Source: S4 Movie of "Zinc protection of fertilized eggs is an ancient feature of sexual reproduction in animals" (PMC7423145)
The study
The authors use a fluorescent zinc indicator to ask whether eggs of several animals release zinc at fertilization or activation, and test what extracellular zinc does to fertilization and early development.

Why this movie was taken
It is the zebrafish (Danio rerio, TU-AB strain) test. These eggs activate when hydrated, without sperm. Dry eggs squeezed from anaesthetised females were put on a slide and activated with distilled, deionised water containing 50 µM FluoZin-3, stated as added 1 min after acquisition began. Left: FluoZin-3 (green), a cell-impermeant dye that brightens when it binds zinc, so it reports zinc outside the cell. The dye arrives with the activating water. Right: bright-field of the same field. Confocal, 5× objective; the methods give one image every 3–5 s. Time stamps are said to be in minutes; the printed clock runs from 00:00:00:00 to 00:00:03:00, probably 3 min, but its fields are unlabelled and its zero is not defined. No scale bar.

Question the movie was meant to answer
Does extracellular zinc signal change around a zebrafish egg when it is activated by water, and if so when and where?

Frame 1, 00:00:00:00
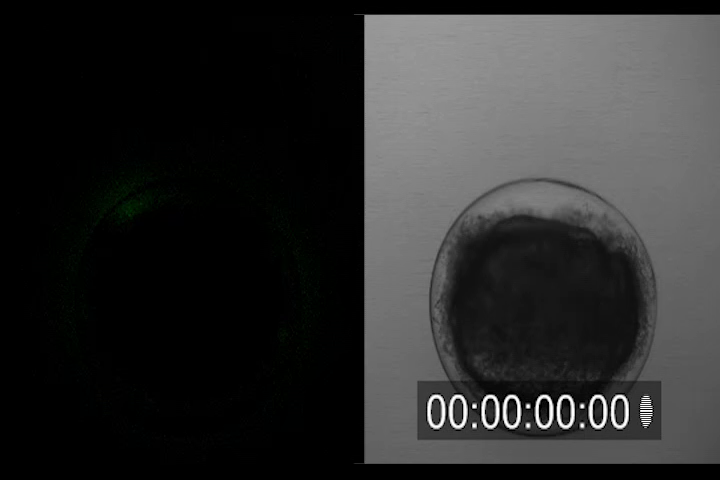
The zebrafish egg is a single large cell packed with opaque yolk, with a cortex holding secretory cortical granules and a surrounding protein coat, the chorion. In zebrafish, contact with water is enough to set off activation without sperm: a calcium rise passes through the egg, the cortical granules exocytose, and the released material draws in water so that the chorion lifts and a perivitelline space opens. The experiment asks whether zinc leaves the egg in this response. FluoZin-3 cannot enter intact cells, so it should report zinc in the bath or the perivitelline space.

At clock zero the egg already seems to have met the water. A clear gap, widest on one side, separates the chorion from the dark, granular egg, which suggests the coat has begun to lift, though transparent cortical cytoplasm could fill part of it. FluoZin-3 is already weakly bright in one patch of the egg's edge, on both sides of the thin dark line of the chorion, with a much fainter halo elsewhere. This fits early, local zinc release, but uneven dye arrival or zinc already in the fluid could produce it too. With no dye-containing frame before activation, this frame provides no true baseline.

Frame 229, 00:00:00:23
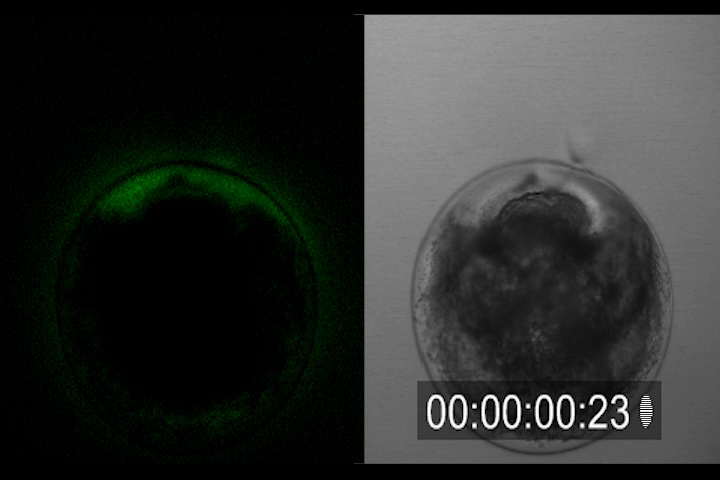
The egg is expanding its perivitelline space, and zinc reported by FluoZin-3 is building up there. The chorion has widened by about 14%, as expected if cortical granule contents draw in water; in other zebrafish eggs, zinc-filled cortical vesicles empty on activation (PMC7518430). Along the side where the gap was widest, the egg surface has pulled into a smooth dome with recessed flanks, probably through cortical contraction; if the clock counts seconds, this is much too fast to be a mature blastodisc.

FluoZin-3 signal rises slowly at first, then steeply from about 0:11 to 0:18. The original patch brightens, then a second patch over the opposite flank, until both nearly fill the crescent, so most of that clear gap is probably dye-filled fluid rather than cytoplasm. A weaker lining at the opposite pole by about 0:10 argues against release from the crescent alone. Brightening while the space grows argues for continuing zinc release, but dye entry could contribute.

At 0:20 and again at 0:22–0:23 a cloudy plume leaves one spot on the chorion beside the egg's peak, with slightly brighter FluoZin-3 at its foot. Perivitelline fluid may be jetting through the micropyle or a tear. The egg interior also becomes mottled and less opaque, perhaps as granules empty and contents shift.

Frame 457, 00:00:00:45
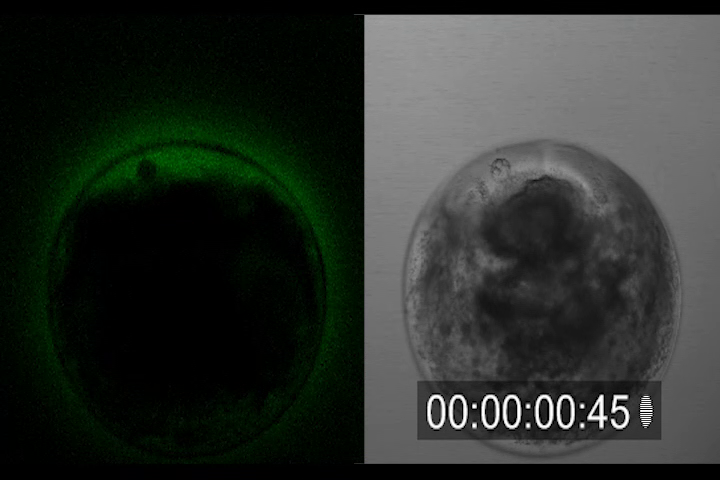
The egg is still exporting or losing zinc, and more of it now lies outside the chorion: the FluoZin-3 halo broadens and brightens most beside the crescent, while the distant bath stays nearly dark. This gradient strengthens the case for an egg-side zinc source with outward diffusion through the chorion, although local dye spread and out-of-focus light could contribute. Signal inside the crescent evens out rather than rising sharply, perhaps because release is slowing or incoming water dilutes the zinc.

The chorion widens only about another 6%. The egg's peak, which nearly touched it, pulls back by about clock 34, joining the two bright flanks. That peak may have been a local attachment, so tethering may have helped shape the earlier dome. It lies to one side of the spot that vented the plumes, so both cannot be the micropyle.

A rounded, dye-excluding body appears over one flank by about 0:34 and moves along the perivitelline space toward the chorion; smaller granular pieces trail it from about 0:42. It looks too large for a polar body; it may be a cytoplasmic fragment or undispersed secretion. If it is a fragment, some zinc could come from egg damage.

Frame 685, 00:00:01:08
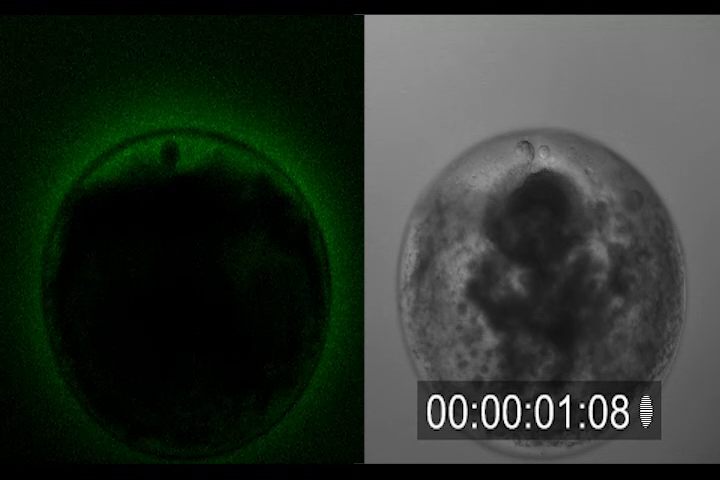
The egg is now spreading zinc outward more than concentrating it beside itself, and at 0:57 it pushes a droplet out through the chorion. The droplet forms at the spot that vented the earlier plumes. FluoZin-3 signal fills it as brightly as the crescent, about twice the level of the bath it displaces, and a small bright spot remains at the outlet once it blurs. Zinc-rich perivitelline fluid, driven through the micropyle or a tear by swelling pressure, explains this most simply, though dye-binding material could look the same.

Elsewhere the halo keeps broadening while the crescent dims by roughly a tenth, so inside and outside become more alike. This fits slowing release, dilution and diffusion through the chorion. The clock rolls over at 60 units, supporting minutes and seconds. No signal jump follows 1:00, so clock zero is probably not acquisition start.

The chorion widens only about 4%, so swelling is slowing. Inside the egg, the dark mass gathers into a rounded lobe above a narrowing waist, suggesting contraction or cytoplasmic and yolk movement. The clearer flanks still largely exclude dye, arguing against widespread membrane rupture.

A second, smaller rounded body appears on the opposite flank; both drift together above the dome. Several such bodies weaken the polar-body explanation, but fragments or undispersed secretion remain possible.

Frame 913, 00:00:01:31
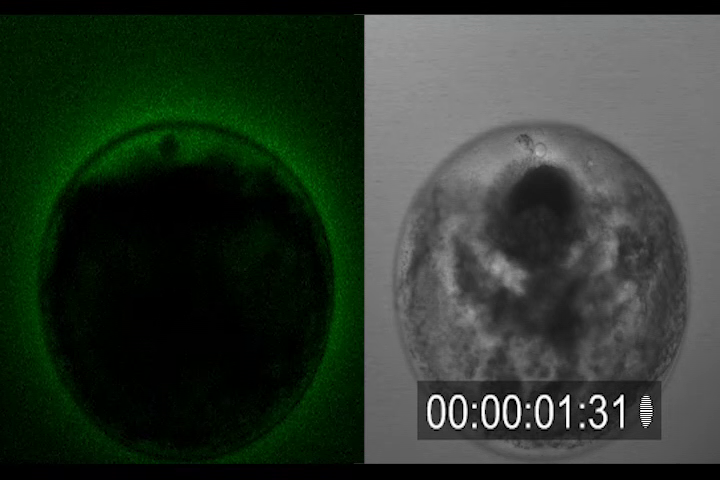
The egg is now in a slower phase, with zinc spreading out more than building up beside it. The FluoZin-3 halo brightens and reaches further into the bath, while the crescent stays nearly level and no longer outshines the fluid just outside the chorion. Incoming water may be diluting zinc or dye in the perivitelline space, or dye may cross the chorion slowly, so brightness alone cannot prove that zinc is still flowing outward. The halo also follows the egg's sides, where the gap is very narrow, which weakens the idea of release only from the crescent.

A second droplet leaves the same outlet at about 1:09 and blurs away by about 1:11. It is less bright than the first but still brighter than the surrounding bath, so repeated venting of perivitelline zinc is plausible.

The chorion widens by only about 3%, so elevation is slowing further. Inside, the dark lobe compacts beneath the egg's peak as a clear cleft opens gradually below one flank, probably through continuing cortical contraction or yolk and cytoplasmic movement. The interior stays essentially dye-free. The larger perivitelline body becomes irregular in bright-field, yet the patch from which it excludes dye stays round, so its contents may be rearranging inside an intact boundary.

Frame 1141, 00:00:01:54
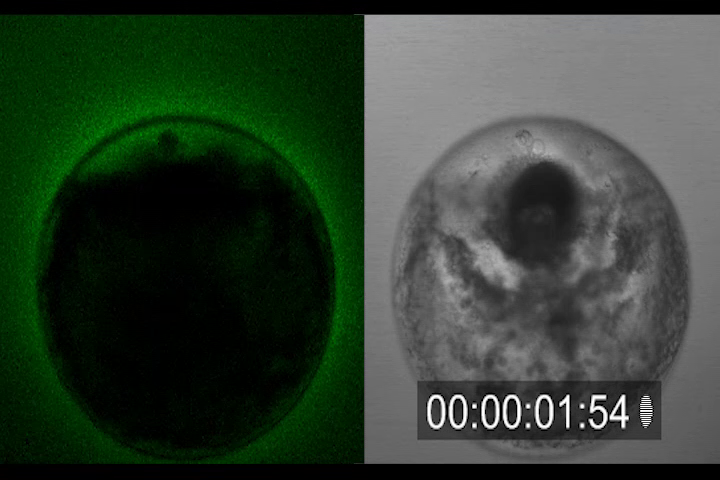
The egg is now mainly reorganising its interior while zinc signal in the bath keeps rising. The dark lobe becomes narrower and more sharply bounded, and the clear clefts under both flanks widen gradually until only a thin, paler bridge links the lobe to the material below. Cortical contraction or cytoplasm streaming between yolk masses could do this. After activation, zebrafish ooplasm is known to flow to the animal pole, but nothing here confirms that the lobe is an early blastodisc.

FluoZin-3 signal stays highest just outside the chorion. It rises there by about a quarter, and by about half further out, while the crescent brightens only slightly. A fixed amount of zinc that was merely spreading should fade near the chorion, so zinc probably still crosses it from the perivitelline fluid or egg, unless more dye is still arriving. The chorion widens by only about 1%.

Another droplet, already blurred, leaves the same outlet at about 1:41 and is almost gone one clock unit later. FluoZin-3 brightens briefly at its foot.

The larger perivitelline body still excludes dye from a rounded patch. Its persistence favours a membrane-bound fragment or a stable gel.

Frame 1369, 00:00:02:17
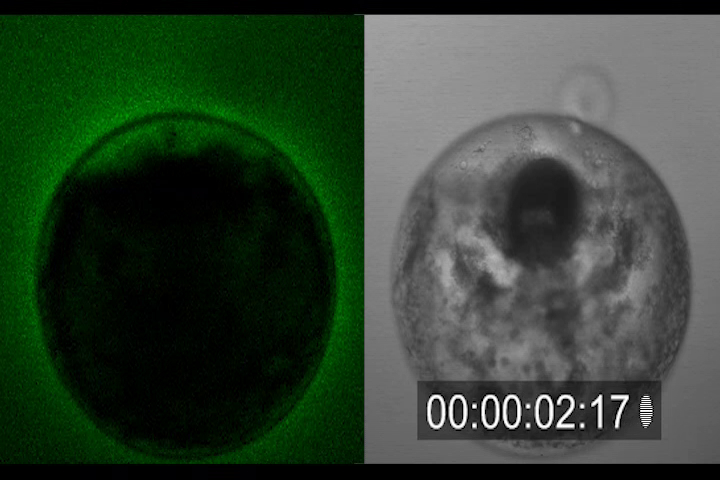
The egg has almost finished lifting its chorion, which widens by less than 1%, and is still rearranging its contents. The dark lobe beneath the peak keeps its shape, while the dark band bordering one cleft gradually breaks up and neighbouring clear patches begin to join. This fits cytoplasm moving between yolk masses, but there is still no clear blastodisc.

FluoZin-3 signal remains strongest just outside the chorion and keeps rising steadily both there and further out, by about 10% and 25%, without a general burst. Continued leakage of zinc from the perivitelline space or egg explains this better than diffusion of earlier zinc alone, though dye redistribution cannot be excluded.

The larger perivitelline body excludes less dye by the end, leaving small dark specks, and its bright-field outline becomes less distinct. It may be breaking down, though tilt or loss of focus could look similar.

The egg vents twice more through the same outlet, at about 2:04 and 2:16. Each time a blurred, ring-shaped droplet appears outside a refractile spot on the chorion and vanishes within a clock unit or so, with brief FluoZin-3 brightening at its foot. Return to one place rules out chance drifting debris and supports pressure-driven extrusion.

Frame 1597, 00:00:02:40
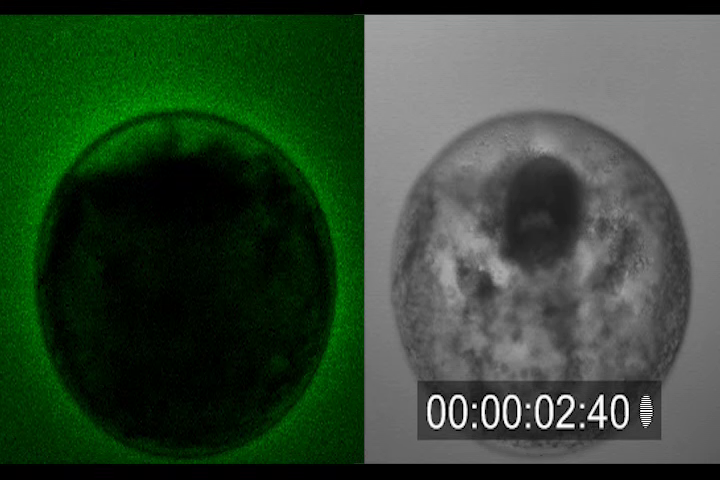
The egg has essentially finished lifting its chorion, which no longer measurably widens, and now slowly redistributes its contents. The dark lobe beneath the peak stays in place. Clear patches in the deeper cytoplasm become broader, while dark material in the cleft breaks up further. This fits continued cytoplasmic movement between yolk masses, still without a recognisable blastodisc.

FluoZin-3 signal keeps rising in the bath, by about 15% just outside the chorion and a quarter further out, with no burst and little change in the crescent. Because the rim brightens as well as the distant bath, a continuing supply of zinc through the chorion is likelier than spreading of an old pulse, with dye redistribution still possible.

The larger perivitelline body loses its rounded outline in bright-field. In its place, a faint dye-poor streak persists between the egg's peak and the chorion. The body may be dispersing into a gel-like strand, or tilting or leaving focus; whether the streak marks the earlier attachment is a guess.

A small droplet sits on the usual outlet at about 2:24 and is fading one clock unit later, with little FluoZin-3 change. Venting therefore continues after swelling has almost stopped, so the perivitelline space is probably still under pressure.

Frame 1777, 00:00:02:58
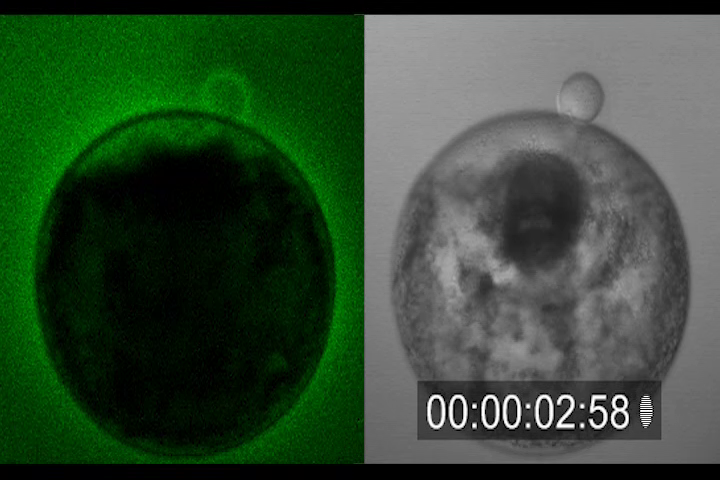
The egg is venting material more often through its one outlet in the chorion, probably under pressure from the swollen perivitelline space. A droplet appears there at 2:40 and blurs into widening rings by 2:41, as a bright refractile streak fills the outlet. Another stands just outside at 2:45 and is gone by 2:47. A slight bulge at 2:54 precedes a larger droplet at 2:57. The micropyle, the chorion's sperm canal, is a plausible outlet, though a tear is possible.

FluoZin-3 brightens briefly outside this spot at 2:44 and 2:54, then outlines the larger droplet as a rim. The droplet at 2:57 is not filled with signal as the one at 0:57 was, so later droplets may carry less free zinc or less dye; the rim suggests zinc or dye collects at the boundary with the bath. These are local events. The wider halo rises only gradually, by about a tenth or less.

The dye-poor streak inside the crescent breaks into specks nearer the outlet and fades, so the perivitelline material may be supplying the droplets. Chorion width is steady.

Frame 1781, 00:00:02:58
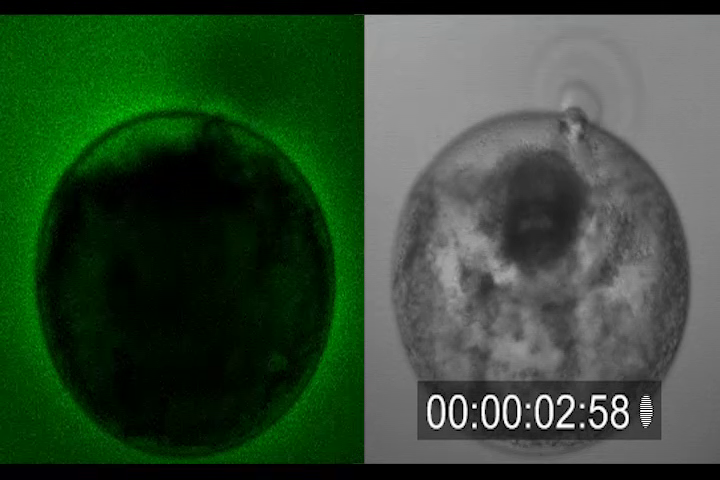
The egg has released the droplet it was extruding and seems to be feeding more material into the same outlet. Within one clock unit the droplet's sharp outline disappears, leaving nested, widening optical rings, as after earlier droplets; it has probably detached and risen out of focus, though bursting is possible. A refractile plug now fills the outlet, and a dye-poor column with a small rounded body reaches it from the egg's peak. This supports pressure-driven extrusion through the micropyle or a tear. The material could be perivitelline gel or egg cytoplasm, so local egg damage remains possible.

FluoZin-3 shows no burst here. It drops sharply inside the crescent where the column appears, and the halo darkens over the outlet, where the material may exclude dye or block light. The first droplets looked like zinc-rich perivitelline fluid; what enters the outlet now excludes the dye, so denser material from nearer the egg may have reached the opening.

Elsewhere the halo and crescent persist, and over so short a step they show no change in zinc supply.

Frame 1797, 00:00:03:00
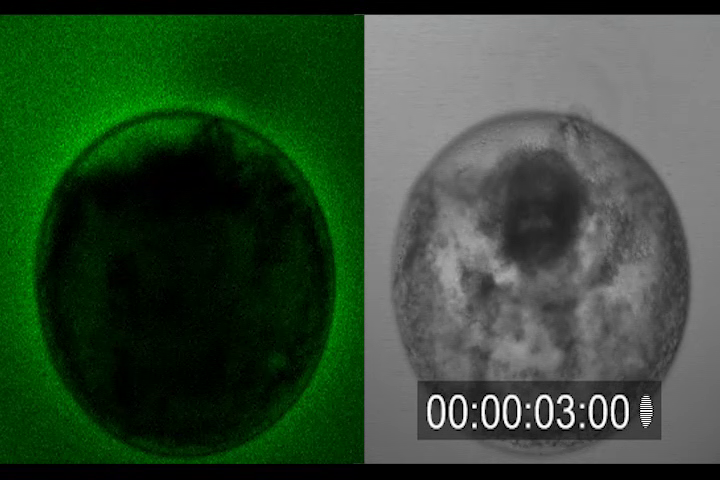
The egg's extrusion through the chorion has paused or tapered off by the end of the movie. The widening optical rings fade by about 2:59, which fits the detached droplet drifting further out of focus or dispersing. The refractile plug gives way to fine mottling and a faint bump outside the same spot. That could be residue or the next droplet starting, so pressure-driven flow may not have stopped. A narrow dye-poor strand still joins the egg's peak to the outlet, so its material is probably still connected there. Whether it is gel or cytoplasm remains unresolved.

FluoZin-3 shows no burst as this droplet goes. Earlier droplets did carry or attract signal, but the bath brightens all around the chorion and without steps at each venting, so this outlet is probably a minor zinc route. The halo and crescent change little in these last moments and the chorion does not widen. Overall, zinc signal appears beside the egg during chorion elevation and is still high and slowly rising around it at the end. Without a dye-containing baseline the movie cannot fix when release began or separate it fully from dye entry.

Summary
Contact with water activates the zebrafish egg; in other work, a calcium rise precedes exocytosis of zinc-containing cortical vesicles (PMC7518430), and the released material draws in water and lifts the chorion. Here that lift is already under way at 0:00. The chorion widens by about 14% by 0:23 and 31% by 1:54, then almost stops. FluoZin-3, reporting zinc outside the cell, brightens from a weak patch at the egg's edge into the crescent between egg and chorion, steeply from about 0:11 to 0:18; a weaker lining appears at the opposite pole. The crescent levels off, dims by about a tenth around 1:00, then slowly recovers. A halo outside the chorion overtakes it after about 1:05 and, with the distant bath, keeps rising to the end. The egg interior stays nearly dye-free, arguing against widespread membrane rupture. Within it, opaque material gathers into a lobe beneath the egg's peak by 1:08 and clear patches widen, probably through contraction or cytoplasmic flow; no blastodisc is recognisable. From 0:20 to 2:57 the egg repeatedly vents plumes and droplets through one spot on the chorion.

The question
Partly. Zinc-dependent signal does increase around this water-activated egg. It is weak and local at 0:00, fills most of the crescent by 0:23, and forms a halo that is still brightening at 3:00. The egg-centred gradient supports the egg as the source. Because signal rises near the chorion and far away together, zinc probably continues to cross the chorion after the steep early rise, rather than merely spreading from one early pulse. The movie cannot fix the onset: the first frame already shows activation, no dye-containing frame precedes it, and the clock's zero is undefined. New images appear about once per clock unit, whereas the methods state 3–5 s, so real durations are uncertain. Dye arrives with the activating water, so its spread could contribute, and the bath is brighter on one side. In the study's frog-egg movie with the zinc chelator TPEN, the signal stays faint even as the egg's envelope lifts, which supports zinc dependence of the dye, but no such control is shown for zebrafish. One egg cannot prove release or locate all its sites.

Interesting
1. Plumes or droplets leave through one fixed spot beside the egg's peak about eleven times (0:20, 0:23, 0:57, 1:09, 1:41, 2:04, 2:16, 2:24, 2:40, 2:45, 2:57). The one at 0:57 is as rich in FluoZin-3 signal as the crescent; by 2:58 dye-excluding material fills the outlet. Pressure may force out perivitelline fluid, then gel or cytoplasm, through the micropyle or a tear. I am confident of the repeated site, but unsure of outlet and contents. Image the micropyle beforehand, and label membrane, cytoplasm and cortical granule glycans.

2. The zinc signal becomes stronger just outside the chorion than in the crescent (from about 1:05). The chorion may slow dye entry, or perivitelline fluid may dilute or bind zinc. The pattern is clear; its cause is not. Compare zinc-insensitive dye of similar size, add calibrated zinc or an impermeant chelator, and measure total zinc in both fluids.

3. The interior clears within about a minute by the clock, leaving an opaque lobe beneath the peak (1:08–1:54). This could be early ooplasmic streaming, yolk contraction or damage. The rearrangement is certain, its meaning uncertain. Track labelled yolk and actin with and without actin inhibitors, and compare with fertilised eggs followed to cleavage.

